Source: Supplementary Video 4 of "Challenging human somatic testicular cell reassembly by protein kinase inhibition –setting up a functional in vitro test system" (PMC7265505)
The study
The authors enzymatically dissociate adult human testis tissue into single cells, culture them in 24-well plates, and use the culture as a model of how testicular cells, including Sertoli and peritubular cells, organise into cord-like structures. They test how the culture responds to K252a, a broad-spectrum protein kinase inhibitor.

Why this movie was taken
It is the highest dose filmed, 5 µM K252a, present from plating. Untreated, vehicle (DMSO) and 500 nM cultures were filmed separately. About 500,000 cells were seeded per well. This is a single-panel, greyscale phase-contrast view with a 10x objective and no fluorescent marker, so individual cell types are not labelled. The multicellular clumps are what the paper calls aggregates. Recording began on day two after seeding, with one frame every 10 min for about 44 h (263 frames; 5 frames per second, so 1 s of video is 50 min). No clock or scale bar is visible in the frames supplied.

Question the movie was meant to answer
How do the cells and aggregates behave over time under 5 µM K252a, in movement, shape and relation to their neighbours?

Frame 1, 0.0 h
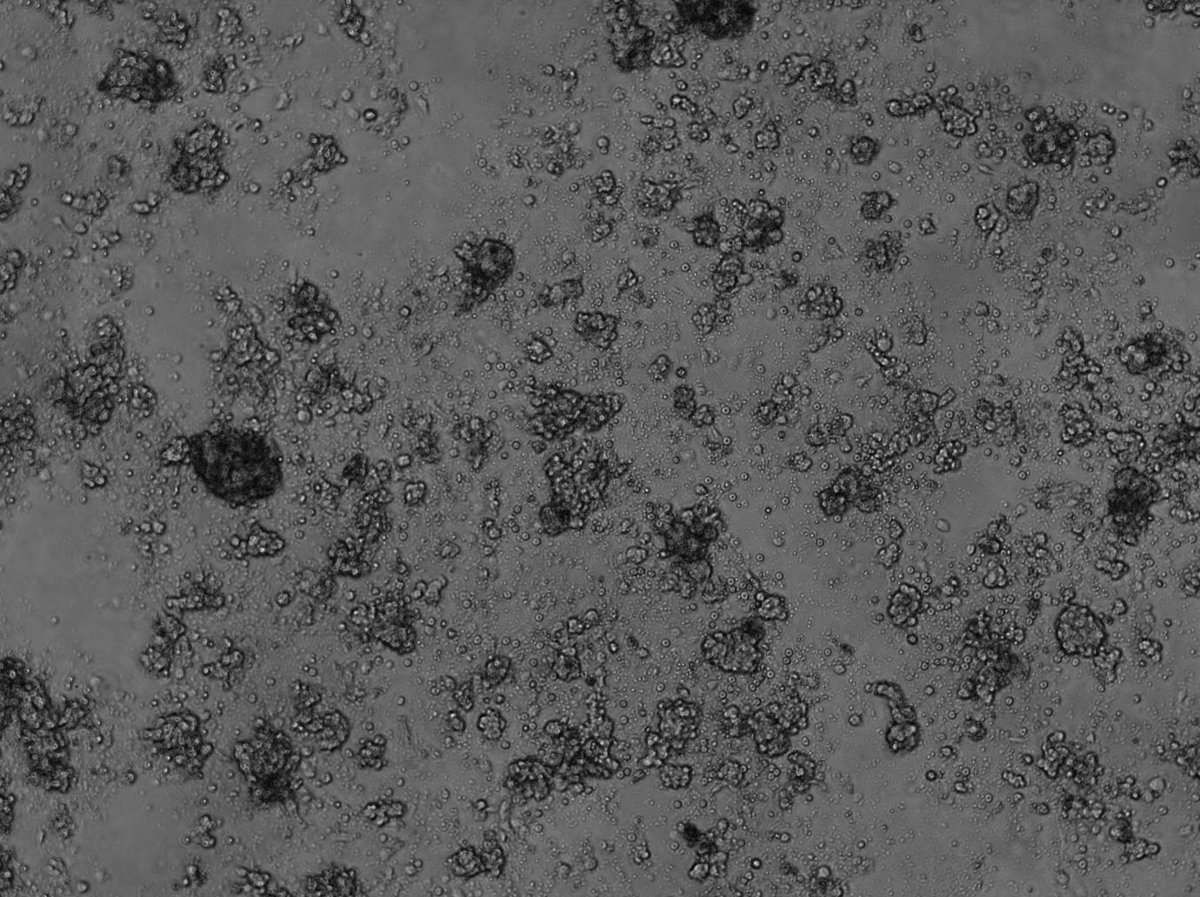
This culture holds the mixed cells of an adult human seminiferous tubule and its surroundings, probably Sertoli, peritubular, interstitial and germ cells, which phase contrast alone cannot tell apart. In the tubule, Sertoli cells form an epithelium and contractile peritubular cells and matrix wrap it. Dissociated testicular cells can partly rebuild this order: like cells adhere, peritubular cells spread and migrate, and actomyosin tension is thought to draw clusters together into cords. K252a, a staurosporine relative, blocks many kinases, including PKC, PKA, CaMKII, myosin light chain kinase and Trk receptors, so the experiment asks whether adhesion can proceed to movement and tissue-scale organisation without that signalling.

On day two, already under the drug, cells have associated but not organised. Many small aggregates lie scattered, most with knobbly outlines in which individual round cells still bulge, suggesting weak compaction. A few are dense and smooth-edged, such as the large dark one in the close-up, which could be a compacted aggregate or an incompletely dissociated tubule fragment. Between them lie single round cells, smaller particles that may be germ cells or debris, and open substrate; a few faint elongated cells suggest limited spreading. I see no clear cellular cables linking aggregates. One frame cannot show whether they move.

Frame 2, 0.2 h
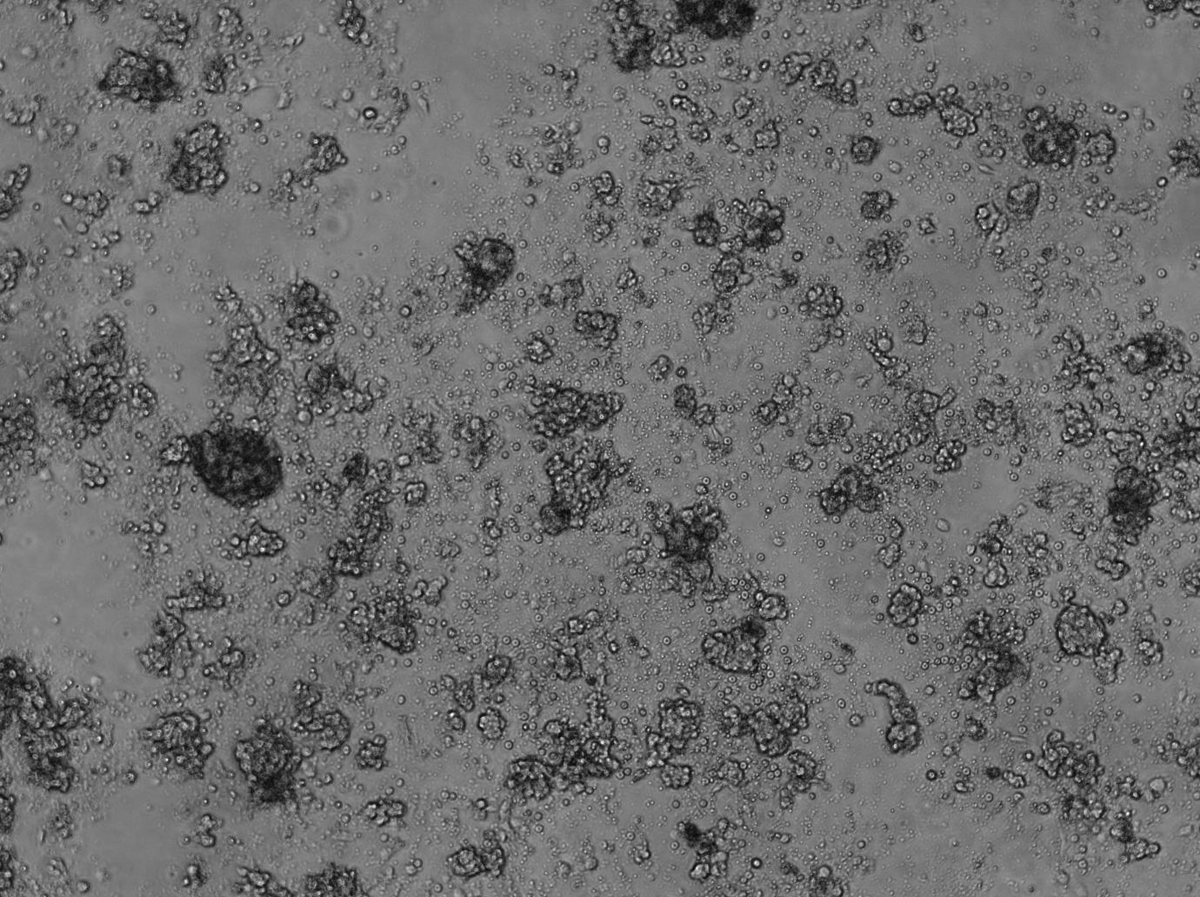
The aggregates hold their position and shape over these ten minutes. The large dense aggregate keeps its outline and the small cluster at its side, and the knobbly aggregates around it keep the same bulging cells and the same gaps between them. None visibly rounds up, fuses or sheds cells, so at least over this interval they are stable and probably attached to the substrate or to each other. Some tiny particles in the open areas have shifted or come into view, most likely loose cells or debris drifting in the medium rather than crawling. The paler background is a change in illumination, not cells thinning or clearing.

This does not yet show an effect of K252a. Migrating mesenchymal-type cells in culture typically cover only micrometres to a cell diameter in ten minutes, and cord formation takes hours to days, so an uninhibited culture might look nearly as still.

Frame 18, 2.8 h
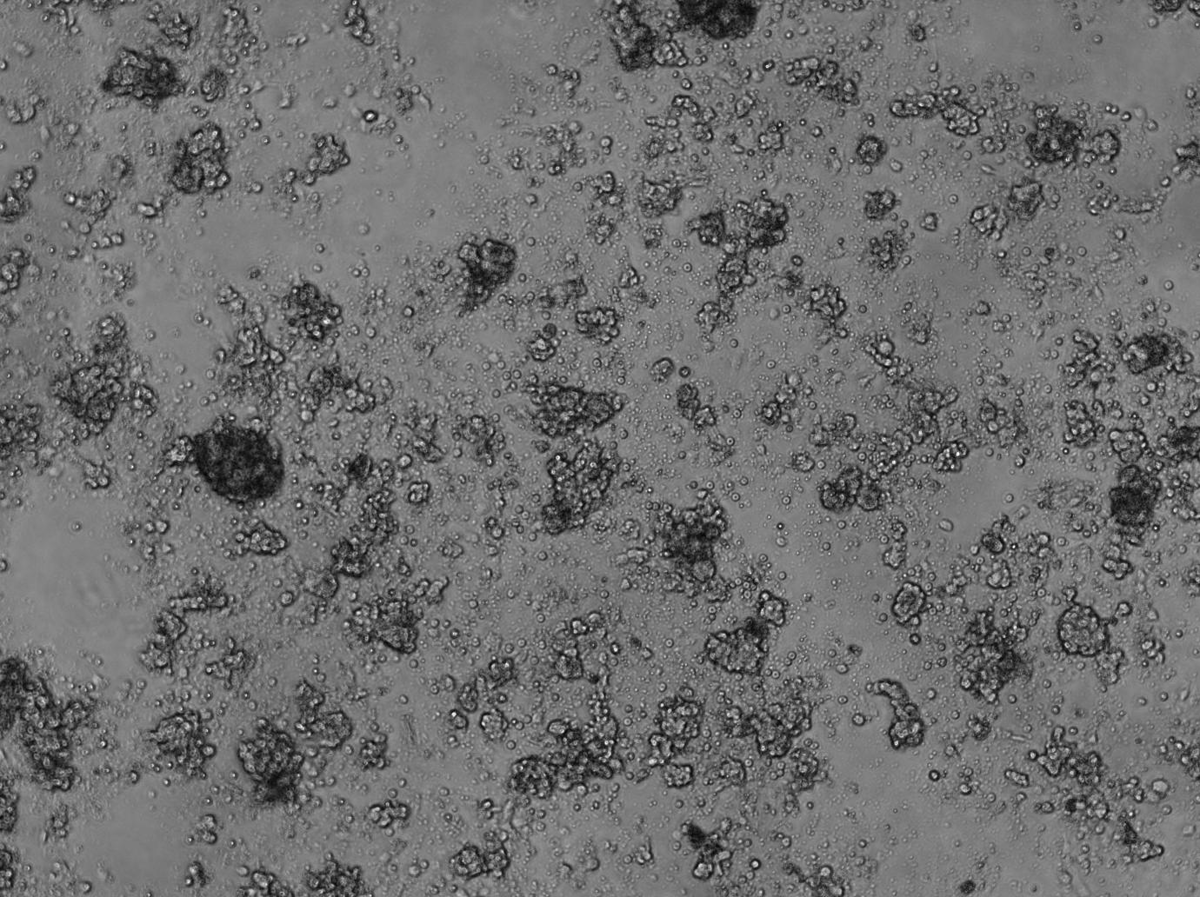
The aggregates are adjusting locally but not reorganising. Over about two and a half hours almost every one stays where it was, and the large dense aggregate is unchanged. A few looser ones alter slightly: the wedge-shaped aggregate near the centre of the close-up has a somewhat cleaner edge, and some small clusters look tighter. This may be early compaction, in which cells enlarge their adhesive contacts and residual cortical tension draws them together, but focus and settling could contribute.

The clearest event is a small round body that appears beside a small cluster between the wedge-shaped and tailed aggregates by about 2 h and then lies against it. I see no protrusion pulling it in, so it probably drifted there and may have stuck.

No cables form between neighbours and the open substrate stays uncolonised. That fits weak migration and traction under K252a, though cords form slowly enough that this is not yet proof of inhibition.

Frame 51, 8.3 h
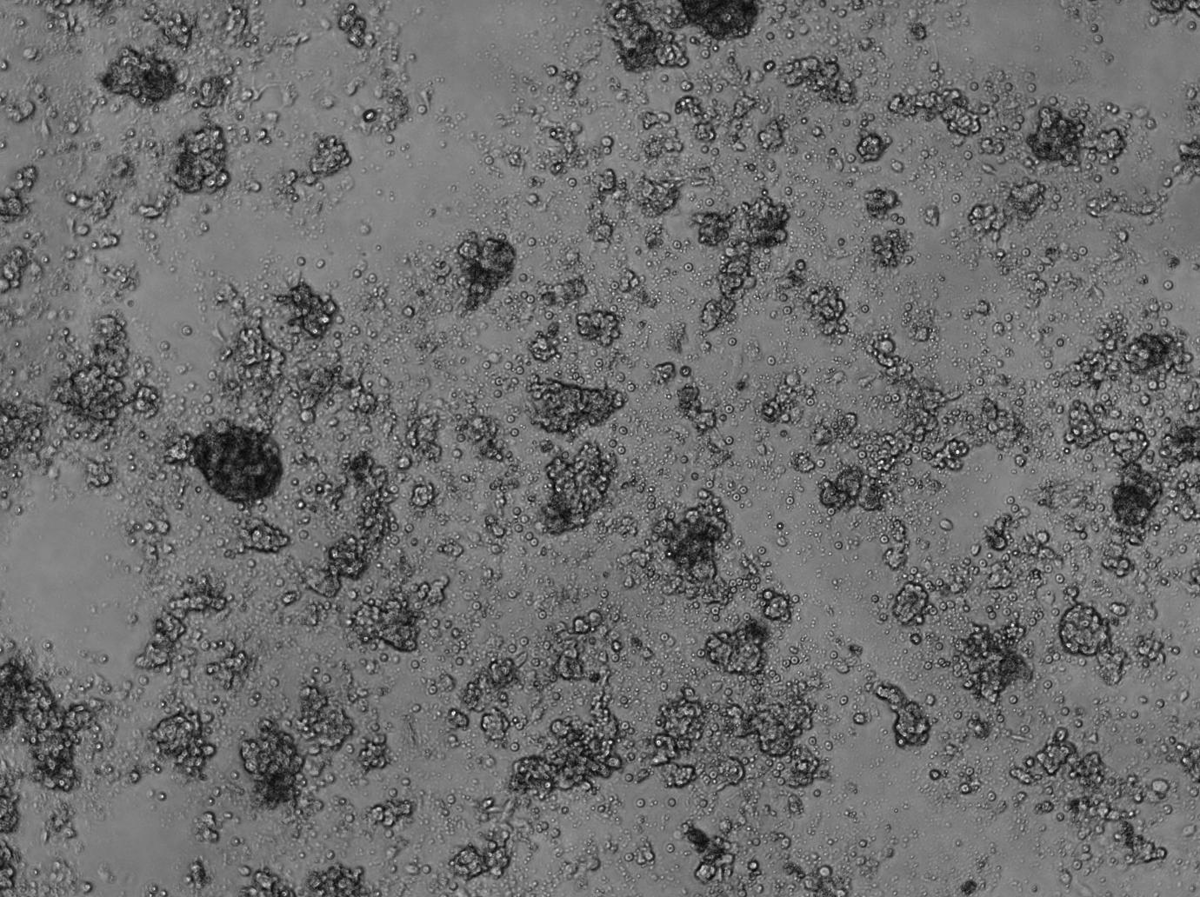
The aggregates are slowly compacting where they sit, which strengthens the earlier tentative reading. Over five and a half hours the tailed aggregate below the wedge-shaped one draws its protruding round lobe and bulging cells into a smoother outline, and the ragged, dense aggregate to its side tightens a little. The large dense aggregate also narrows by about a fifth where it faces the small cluster at its side, the start of a taper toward that contact. The changes are gradual and local, as expected if cells enlarge adhesive contacts and cortical tension minimises exposed surface. K252a may leave enough actomyosin contractility for this, for instance through Rho kinase, but shrinkage of stressed cells could look similar.

Compaction is not joining neighbours. The small cluster next to the dark-tipped aggregate rounds up and stands slightly more apart from it, and the hook-shaped cluster shortens its tail and rounds its body. Cohesion within aggregates therefore seems to outpace any pull between them. A few thin processes may exist, but I see no sustained migration or cables, consistent with impaired long-range traction, pending comparison with the controls.

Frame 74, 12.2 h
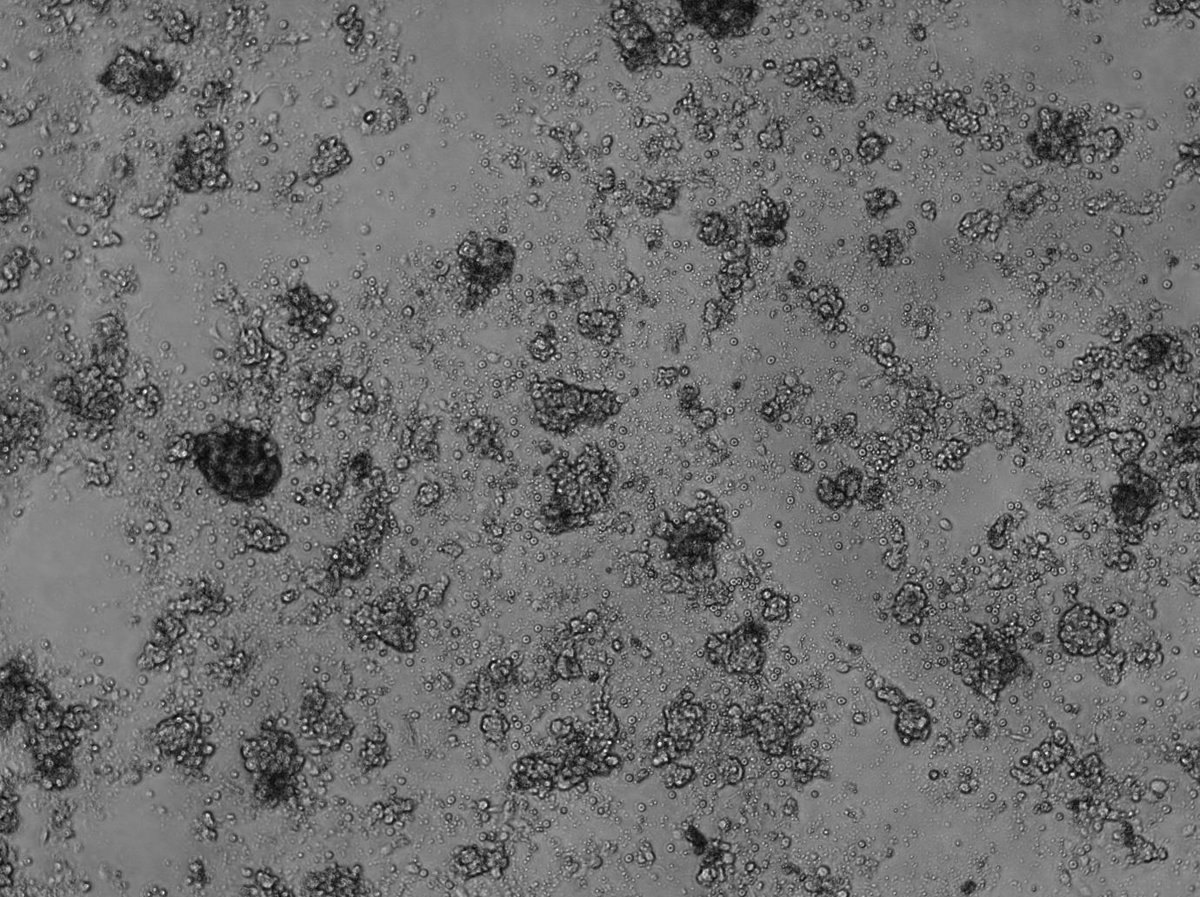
The aggregates continue to compact in place, and the changes stay slow and local. The loose cluster beside the dense aggregates at the edge of the close-up draws its irregular outline into a rounder mass, and the dark-tipped aggregate pulls in so that its parts look less separate. Cells are probably enlarging their contacts under residual cortical tension. The smooth spherical aggregate below barely changes, perhaps because it was already near its lowest-surface shape.

The hook-shaped cluster now has a rounder body with a straighter, narrower tail that points into the open substrate, so my earlier reading that the tail was simply shortening was too simple. The tail could be held taut by an attached, elongated cell, which would mean that spreading and short-range traction are not wholly blocked. A fine process in the loose central group also persists, but draws no neighbours together.

Aggregates neither travel nor fuse, and the clear areas remain uncolonised. Local cohesion thus persists while tissue-scale organisation does not advance.

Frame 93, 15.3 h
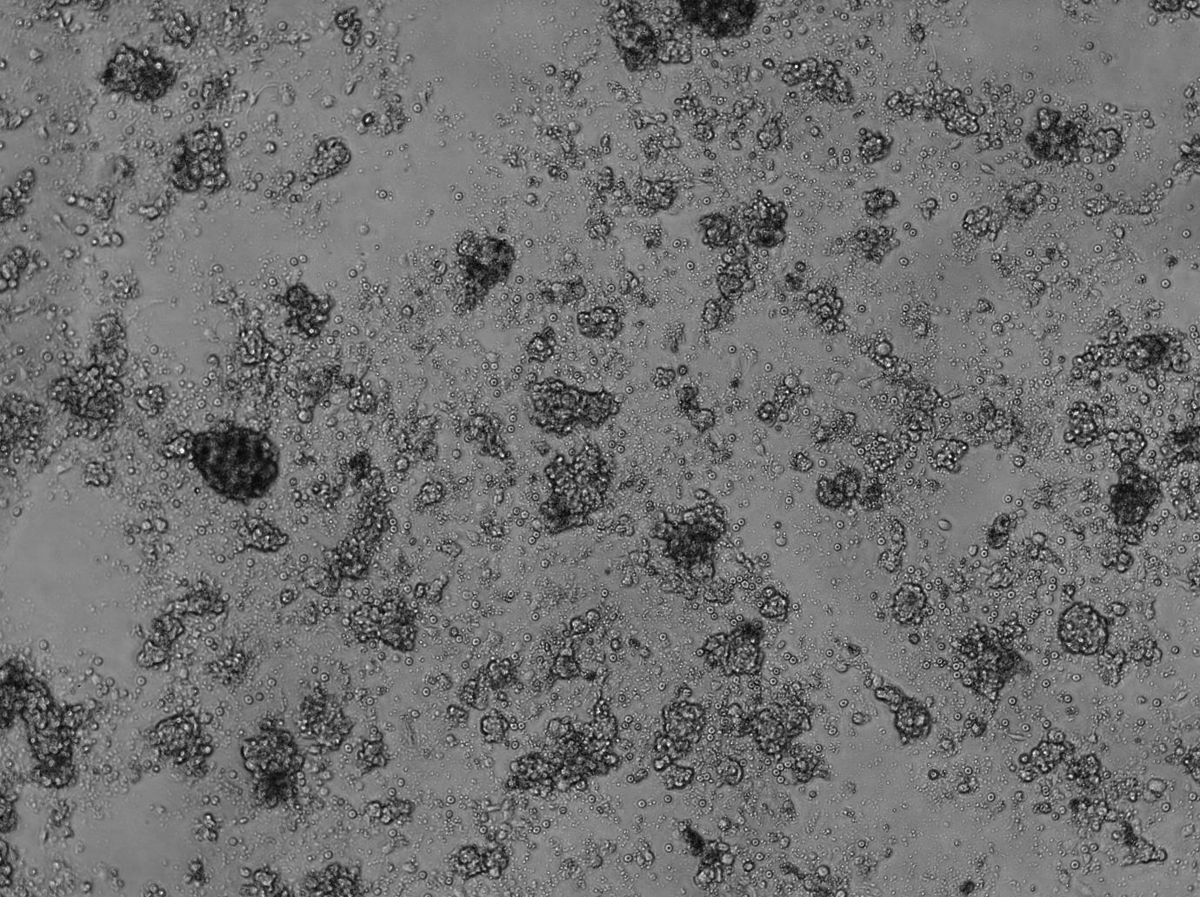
A few elongated cells now reach across open substrate, although the aggregates themselves hardly move over these three hours. A thin, straight process becomes distinct in the gap between the wedge-shaped aggregate and the tailed one below it, touching both and spanning about three small-cell diameters. Its straightness suggests it is held under some tension, but the gap does not narrow. In the clear area beside the loose group of the close-up, a fine curved process lengthens from a short stub, while a thin, fan-shaped cell at the group's edge loses its spread form. Some cells can therefore extend under K252a, while others fail to stay spread. Sharper focus makes such thin structures easier to see, so they may have begun forming a little earlier.

The wedge-shaped aggregate draws in its narrow end slightly and the hook-shaped cluster keeps its tail, fitting continued adhesion under modest cortical tension, although stressed cells that shrink could look the same. The loose group's cells neither converge nor line up into a cord. Probably such processes carry too little traction, or anchor too few cells, to pull aggregates together. Mere persistence of the aggregates does not show that all their cells are alive.

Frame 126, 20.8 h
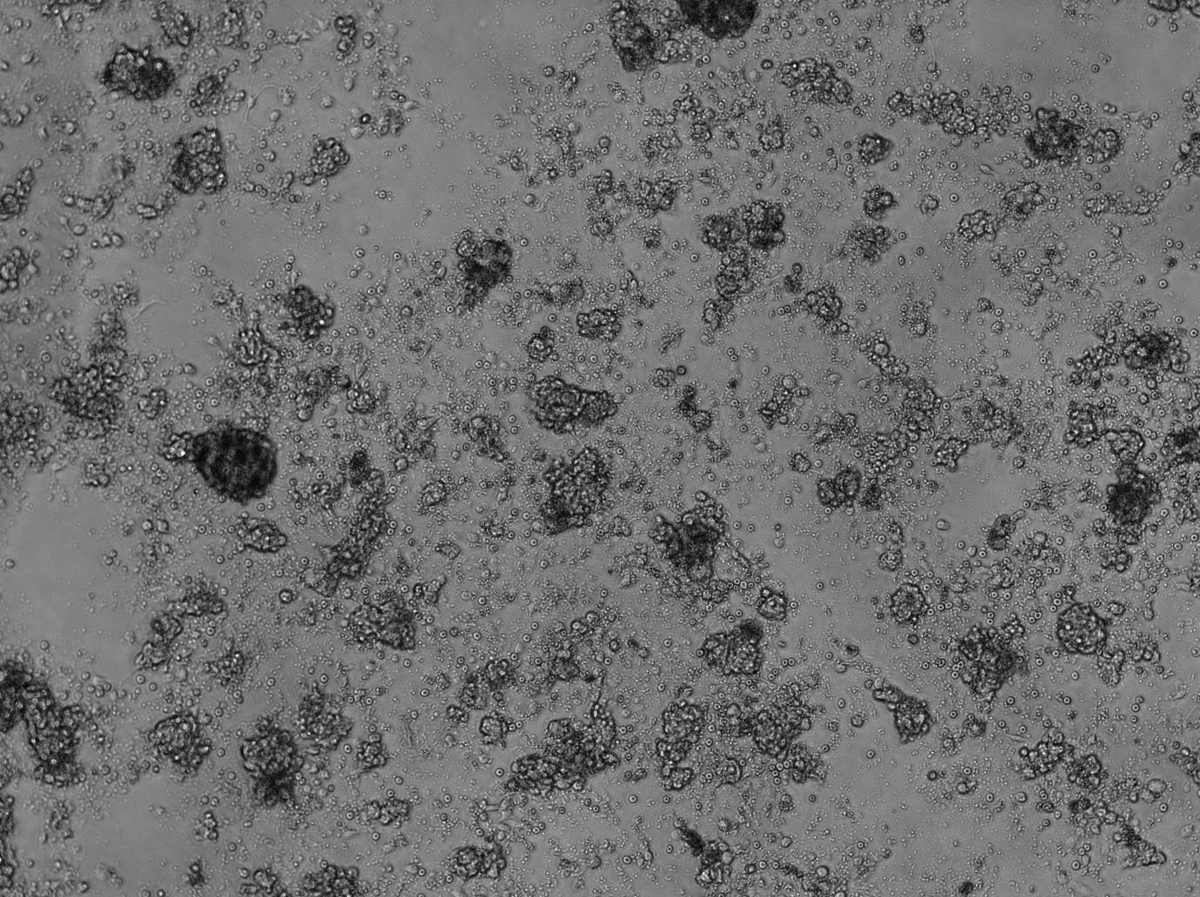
Local remodelling now links some close neighbours. In the dark pair up and to the side of the wedge-shaped aggregate, the smaller lobe shifts toward the larger and cells fill the space between them until they touch at about 20 h. Beside the ragged, dense aggregate near the tailed one, a loose beaded file of cells straightens into a smooth strand joined to the aggregate's flank. An elongated cell or cells probably gripped both the aggregate and the substrate, so some spreading and traction survive K252a over a few cell diameters.

The hook-shaped cluster also changes shape. The narrow neck between tail and body fills in, and the rounded body becomes an angular wedge with the tail as its narrow end. Cells in the tail are probably being drawn in as contacts enlarge, while the corners suggest points still held by adhesion; partial detachment of the tail could look similar. The spherical aggregate stays in place but is slightly less regular, with small cells at its edge.

The straight process between the wedge-shaped and tailed aggregates persists without drawing them together, and the wider clearings stay open. Short-range tension thus reshapes and joins immediate neighbours without becoming the coordinated pull that would build cords.

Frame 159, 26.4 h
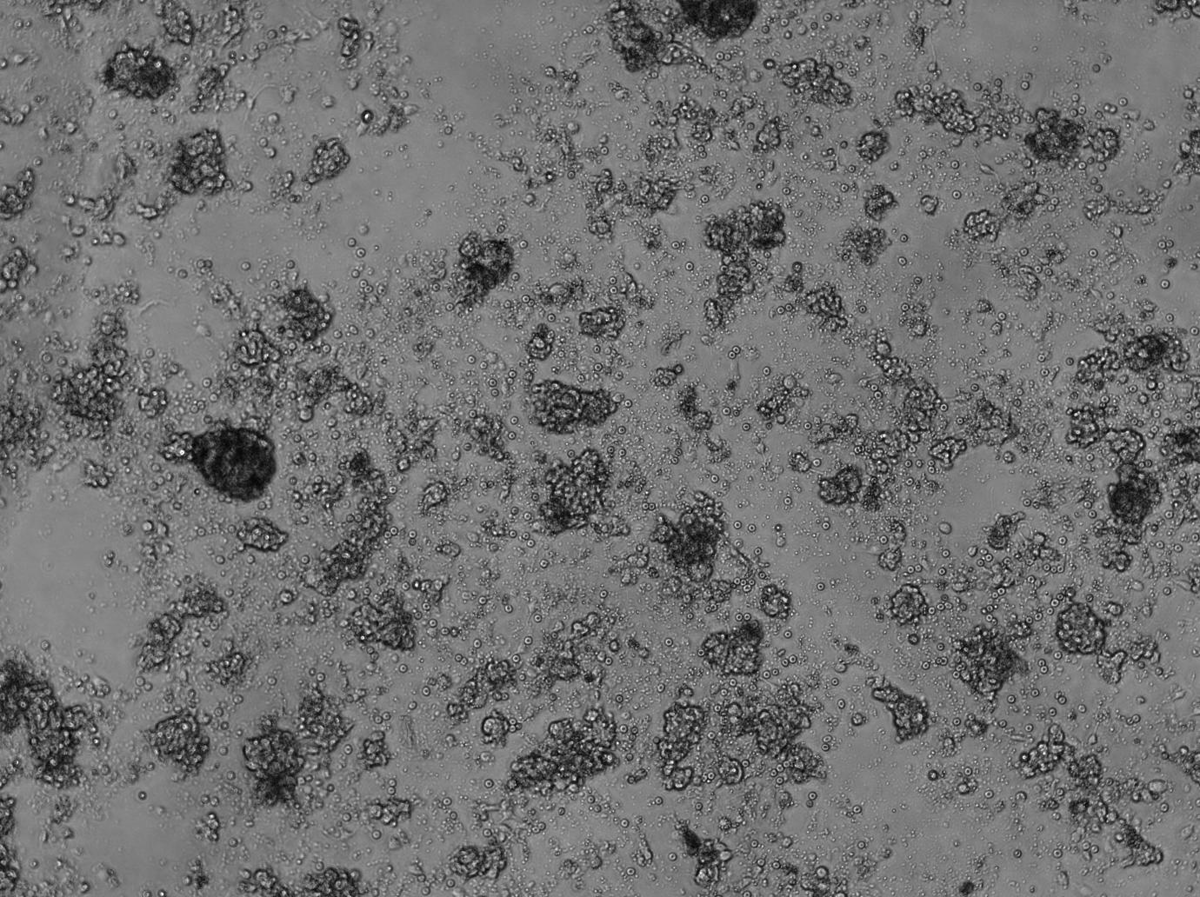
Compaction now tightens cell groups that have already come into contact. In the dark pair up and to the side of the wedge-shaped aggregate, the lobes shorten the notch between them and form a more continuous mass. Near the lower edge, a loose elongated aggregate loses its upward stalk of cells and draws into a denser, smoother-edged body. Both changes build up gradually, as expected if cells enlarge contacts under residual cortical tension.

The large dense aggregate shrinks a further few per cent in outline without moving and keeps narrowing toward its small neighbour. Its mottled texture looks fainter, but focus is softer here, so this need not mean that its cells pack more tightly or deteriorate. The strand on the flank of the ragged aggregate stays straight and thin, so that attachment is lasting rather than a passing contact.

Groups separated by more than a few cells still do not approach one another, and most of the open substrate remains uncolonised. Under K252a, reorganisation seems to work mainly where cells already touch or almost touch.

